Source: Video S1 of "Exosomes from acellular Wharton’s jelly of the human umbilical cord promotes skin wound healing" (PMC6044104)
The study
The authors isolate exosomes by differential centrifugation from Wharton's jelly (the mucous connective tissue of the human umbilical cord) after removing its cells, and test what these exosomes do to cultured skin cells and to skin wounds in mice.

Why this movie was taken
To follow labelled exosomes added to living cells. Mouse fibroblasts expressing EYFP (shown green) were grown for 24 h in a chamber slide, then given exosomes stained with Exo-Red (red), a cell-permeable, acridine orange-based dye that binds RNA and DNA noncovalently; it does not label the exosome membrane. Imaging was by automated confocal fluorescence microscopy (Opera Phenix). One field, both colours merged. No treatment label is printed; the red signal indicates the exosome-treated group, not the untreated control. The paper refers to times up to about 3 h, but no clock or scale bar is visible in the two frames seen, and the frame interval and exact start and end times are not given.

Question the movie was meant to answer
Where is the red exosome label relative to the green cells, and does its position or brightness change over time?

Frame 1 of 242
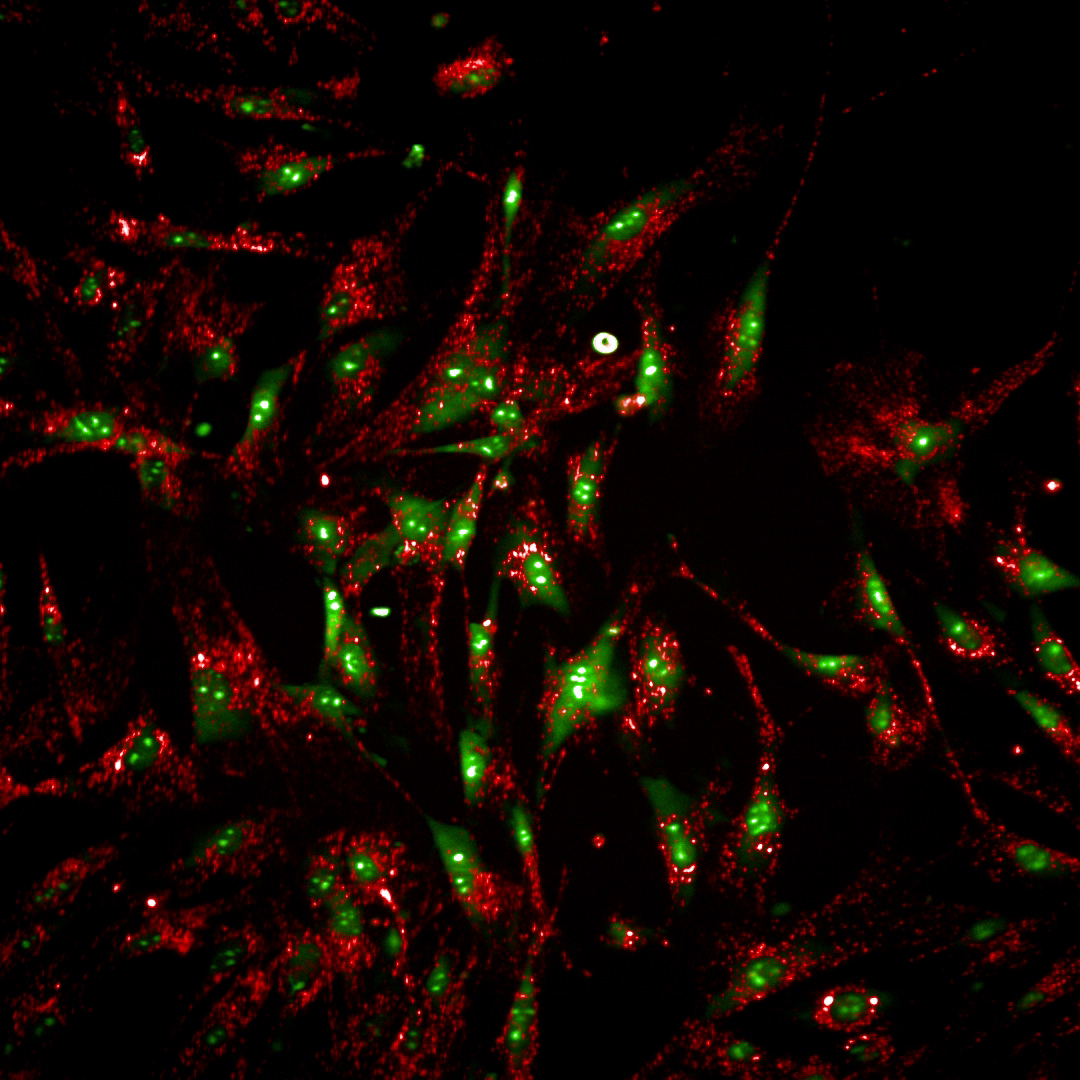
These mouse fibroblasts are already heavily loaded with Exo-Red label when the movie opens, so the first contact between label and cells was not captured. Spindle-shaped and spread cells carry hundreds of Exo-Red puncta in the cytoplasm and along their long, thin processes, while the cell-free gaps hold few. Many cells concentrate brighter puncta beside the nucleus, which itself is largely free of them. In other cells, exosomes bind the surface, enter mainly by endocytosis, and travel along microtubules toward perinuclear late endosomes and lysosomes. The pattern here fits that route, but one merged view cannot separate internalised from surface-bound label.

The experiment asks whether this label moves or builds up. Exo-Red reports nucleic-acid-binding dye, not exosome membrane. Acridine orange that leaks out can collect in acidic lysosomes and emit at long wavelengths, so some puncta may be free dye.

The EYFP channel raises the same caution. Its signal fills some cell bodies, as soluble EYFP should, but is strongest in nuclei, with one to several intense spots that look like nucleoli. Free EYFP does not normally enrich there; RNA-bound acridine orange, which emits at shorter wavelengths, probably contributes. Dye may therefore already have reached nuclei, even without exosomes doing so.

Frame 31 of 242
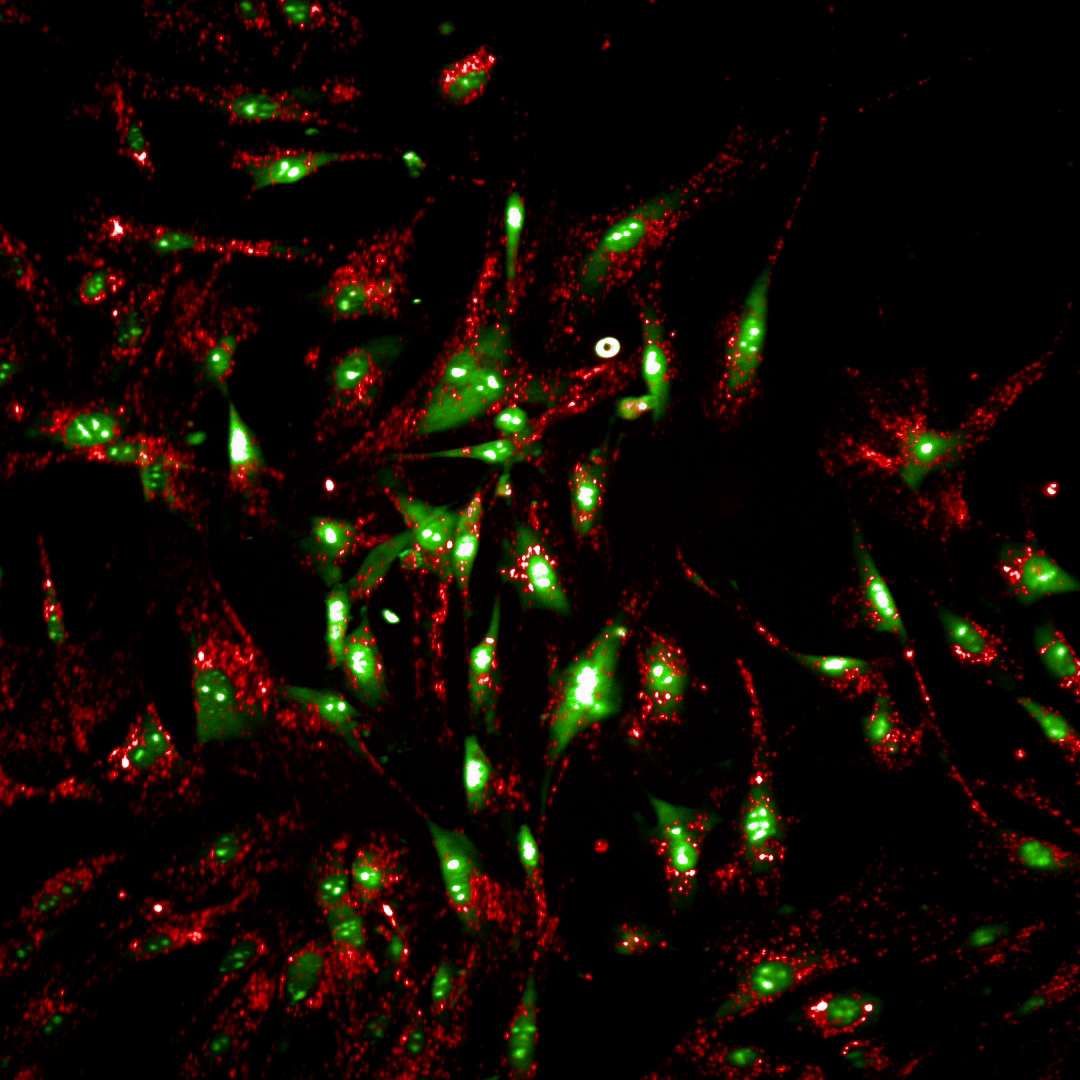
The fibroblasts keep Exo-Red puncta in the cytoplasm and processes, but the label is not building up. The brightest puncta, including perinuclear clusters, hold their total area, while faint puncta thin out in several spread margins and long processes and nuclei gain no obvious puncta. Clearing from the periphery could reflect inward transport, dye loss, bleaching or a focus change; no individual punctum can be followed here to decide.

The larger change is in the EYFP channel, and it has two phases. Cytoplasmic signal first dims by about a fifth, up to around frame 15, as bleaching EYFP would. Then nuclei and nucleolus-like spots brighten strongly, some until they merge into one saturated mass, and the cytoplasm regains its starting level. A rise that follows a fall is hard to explain by EYFP alone and strengthens the suspicion of dye crosstalk: acridine orange escaping acidic vesicles, perhaps through light damage, would lose red emission there and fluoresce green on nucleic acids. Cell thickening could also contribute.

One spindle-shaped fibroblast at the left of the central group shifts and becomes a compact, tapered, much brighter cell, and the spread cell at the right edge of the group draws its label into radial streaks. Both suggest retraction, possibly phototoxic.

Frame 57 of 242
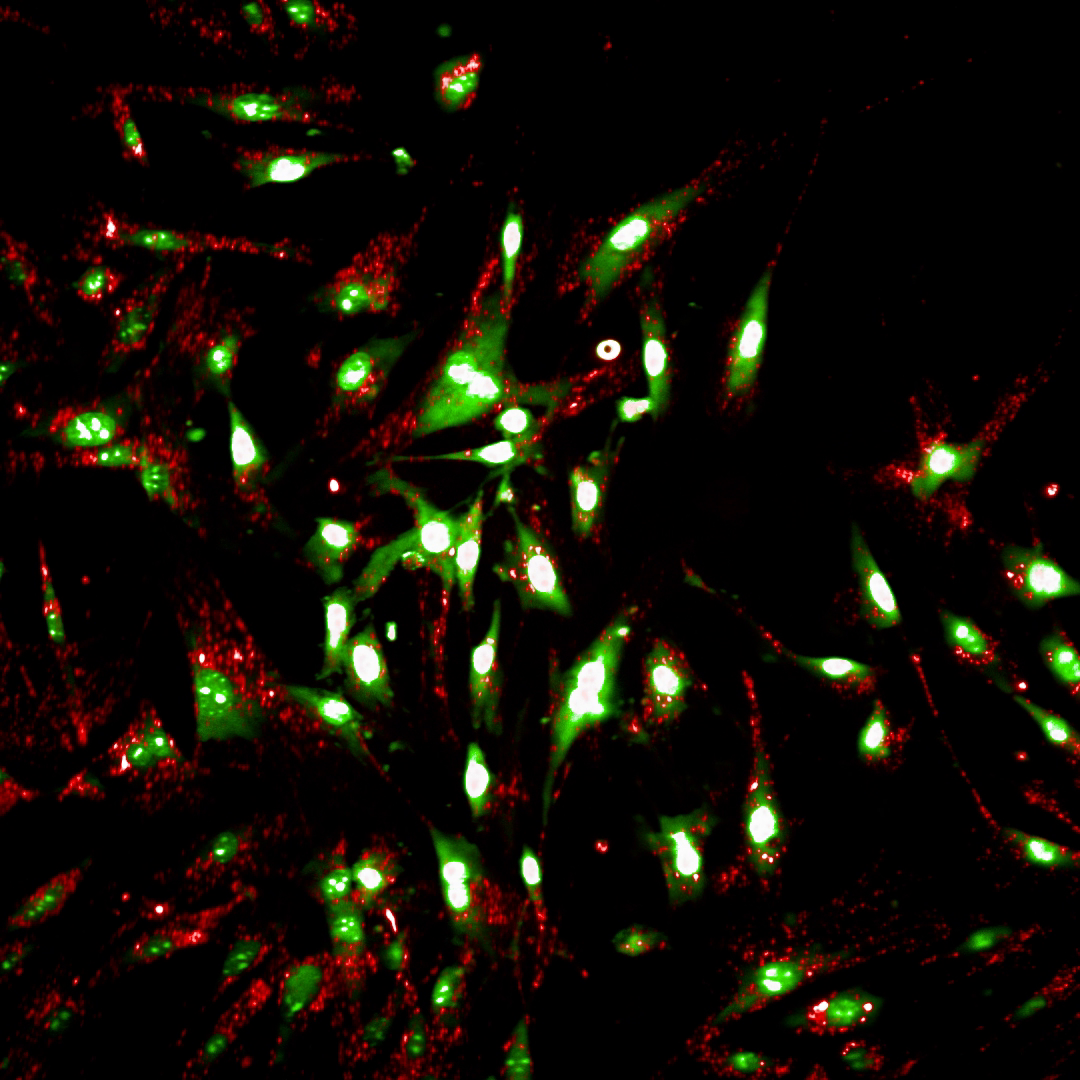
The fibroblasts appear to be moving dye from vesicles into nuclei and cytoplasm rather than gaining exosome label. In the central and right-hand groups, Exo-Red puncta fade or disappear, including many perinuclear clusters that had persisted, while the EYFP-channel signal spreads from nucleolus-like spots to saturate whole nuclei and brighten cell bodies. Many cells on the left keep both puncta and distinct nucleolus-like spots. Because bleaching or defocus alone would not raise the nuclear signal, this pairing favours acridine orange leaking from acidic vesicles and binding nuclear DNA and RNA, though saturation prevents measurement. It does not show exosomes entering nuclei.

The spread fibroblast at the right edge retracts further, fastest late in the interval: its radial streaks shorten and gather at a compact, brighter body. Its label is thus carried inward at least partly by cell contraction. Probably light-activated dye is damaging lysosomes and stressing these cells, but no unexposed or dye-only control is visible here.

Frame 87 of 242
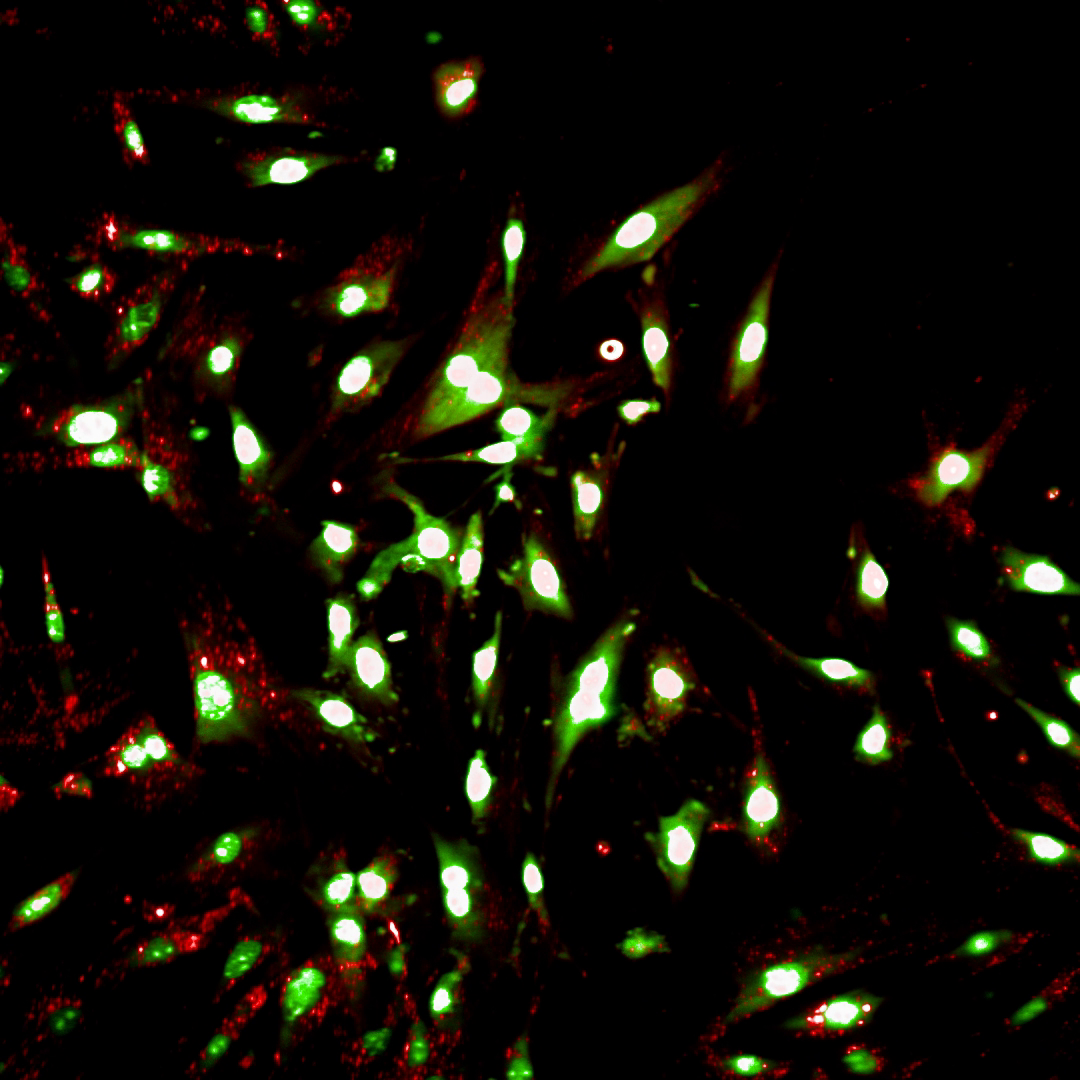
The fibroblasts continue to lose vesicular dye, and the change now reaches cells that lagged. In the central group, Exo-Red puncta largely vanish. On the left, separate nucleolus-like spots merge into saturated nuclei in several cells, while the large spread cell there develops a bright, mottled nucleus but keeps many puncta. Uneven timing between neighbours suggests each cell crosses its own threshold of lysosomal leakage, probably set by dye load and light dose.

Some cells, including the retracting fibroblast at the right edge, replace discrete puncta with a diffuse Exo-Red haze through the cell body. That fits dye released into cytosol and binding RNA, although spillover from the very bright EYFP channel could contribute, especially in nuclei. It is not evidence of exosome cargo delivery.

Just below that fibroblast, a spindle-shaped cell loses its long process abruptly midway through the interval, leaving a small bright bead beside a shortened body. This looks like cytoskeletal collapse with retraction or blebbing, further evidence of stress, though death is not established.

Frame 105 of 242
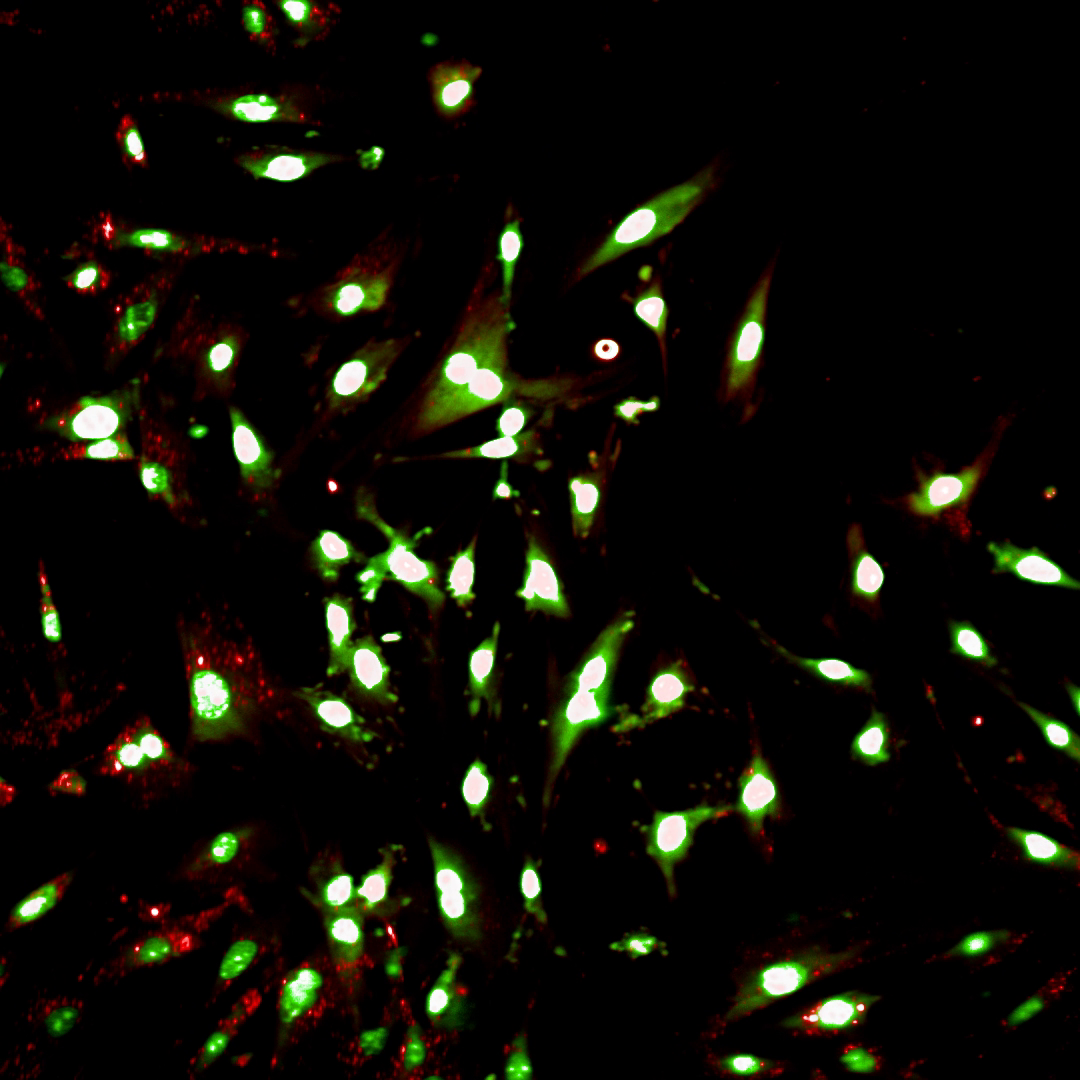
The fibroblasts now change mainly in shape: as Exo-Red puncta keep fading, many cells that already lost them contract. In the central group, the branched fibroblast is pulled in steadily through the whole interval, its nucleus travelling about one nuclear diameter without any sudden jump, while its broad lobe shrivels into knobs and beads. Neighbours become jagged and shed or strand small bright fragments. To the right, a spindle cell's long thin process breaks about midway, leaving a remnant behind. This resembles loss of adhesion and blebbing from actomyosin contraction, probably downstream of lysosomal and oxidative damage. The steady pull favours sustained tension over one abrupt detachment. Apoptosis is possible, but saturation hides nuclear condensation and there is no death marker.

Dye release and collapse are separable. The broad, triangular area with two touching nuclei has mostly diffuse signal yet stays spread, so leakage does not immediately dismantle adhesion. The large spread cell on the left keeps a mottled nucleus and many, though fewer, puncta, consistent with uneven thresholds. Nothing indicates new exosome uptake.

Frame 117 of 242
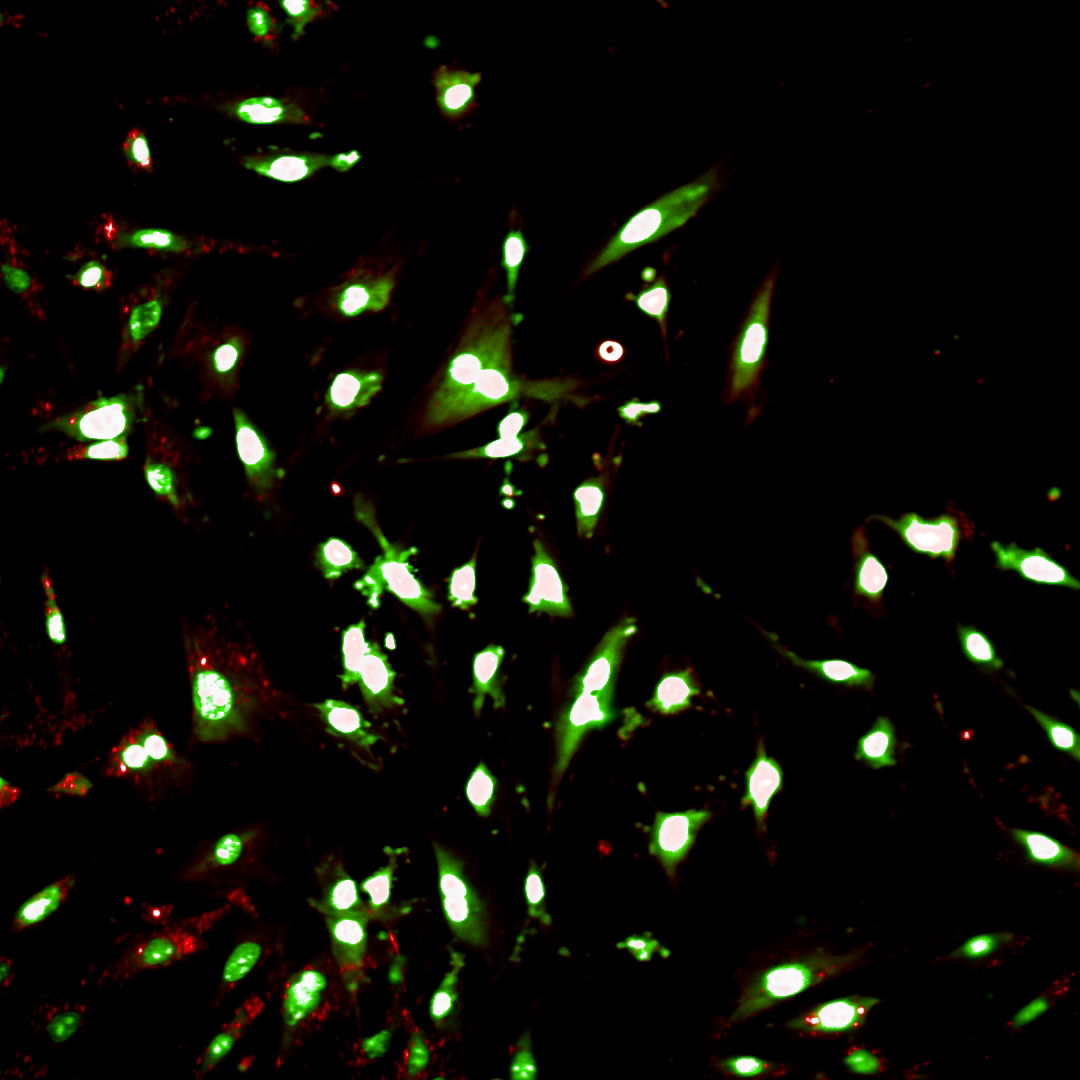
The fibroblast at the right edge of the group, which had been retracting, now collapses. Its long outer process disappears and its body shifts toward the neighbouring spindle cell early in the interval. It then thickens into a blocky, saturated mass, tethered toward that neighbour by a thin, curved process and leaving faint Exo-Red residue on the side it vacated. With no broad leading edge, this looks more like recoil toward surviving attachments than migration, probably driven by actomyosin tension once adhesions fail. Part of its brightening probably comes from cytoplasm piling up in a thicker cell, so it cannot all be read as further dye release.

In the central group, a separate elongated fibroblast slides down onto its neighbour midway, and by the end their saturated bodies touch, as if a shared attachment were shortening. Others follow: one in the lower central group loses the arm reaching its neighbour, another rounds up away from a stranded lobe, and a small fragment below the paired nuclei splits into beads. The triangular area around those nuclei stays spread, and many cells on the left keep puncta. The damage still advances cell by cell, and no cell visibly gains Exo-Red puncta.

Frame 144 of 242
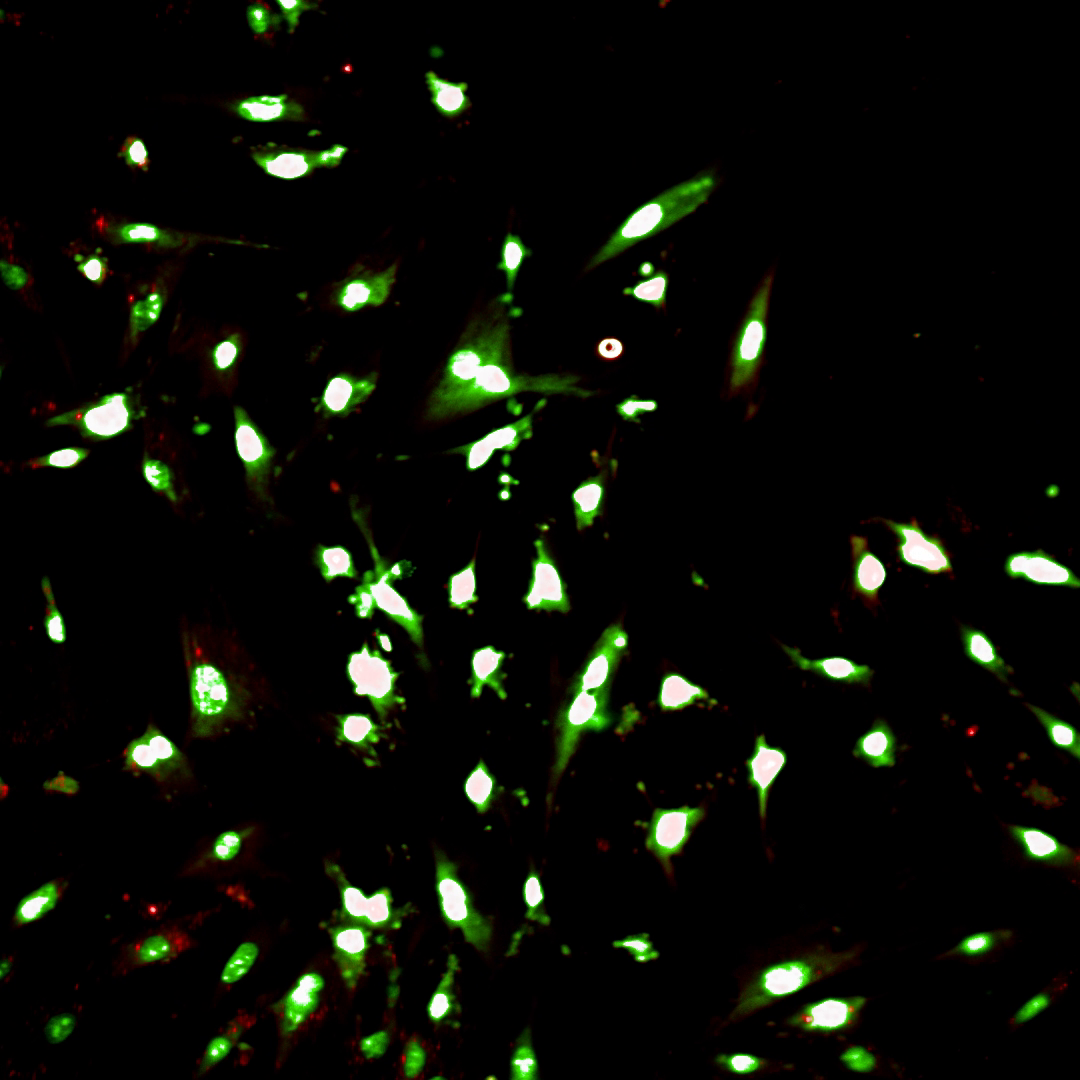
The remaining vesicular label now fades on the left too, with little further nuclear rise to match it. The large spread fibroblast loses most of its Exo-Red puncta while its mottled nucleus stays constant. That nucleus had already brightened strongly, reaching a plateau near the display limit around frame 81, so this cell did show the earlier pairing; its later fading is what lacks a partner. In smaller left-hand cells whose nuclei are not saturated, nuclear signal creeps up by only a few per cent while most puncta vanish. The thin scatter of puncta below the small spindle cell at the left edge also disappears. In these places bleaching, or dye loss from vesicles, explains the late fading at least as well as transfer to nuclei.

Contraction continues among the damaged fibroblasts. In the central group the two cells already in contact are drawn tighter early and become one spiky, saturated mass, and just below the paired nuclei two touching cells slide over each other. They probably overlap or pull on shared contacts; membrane fusion cannot be inferred. A lower pair comes into contact late. On the left, a spindle cell slips away from its large neighbour early, suggesting the release of a cell contact. The triangular two-nucleus area still holds its spread, and no cell visibly gains puncta.

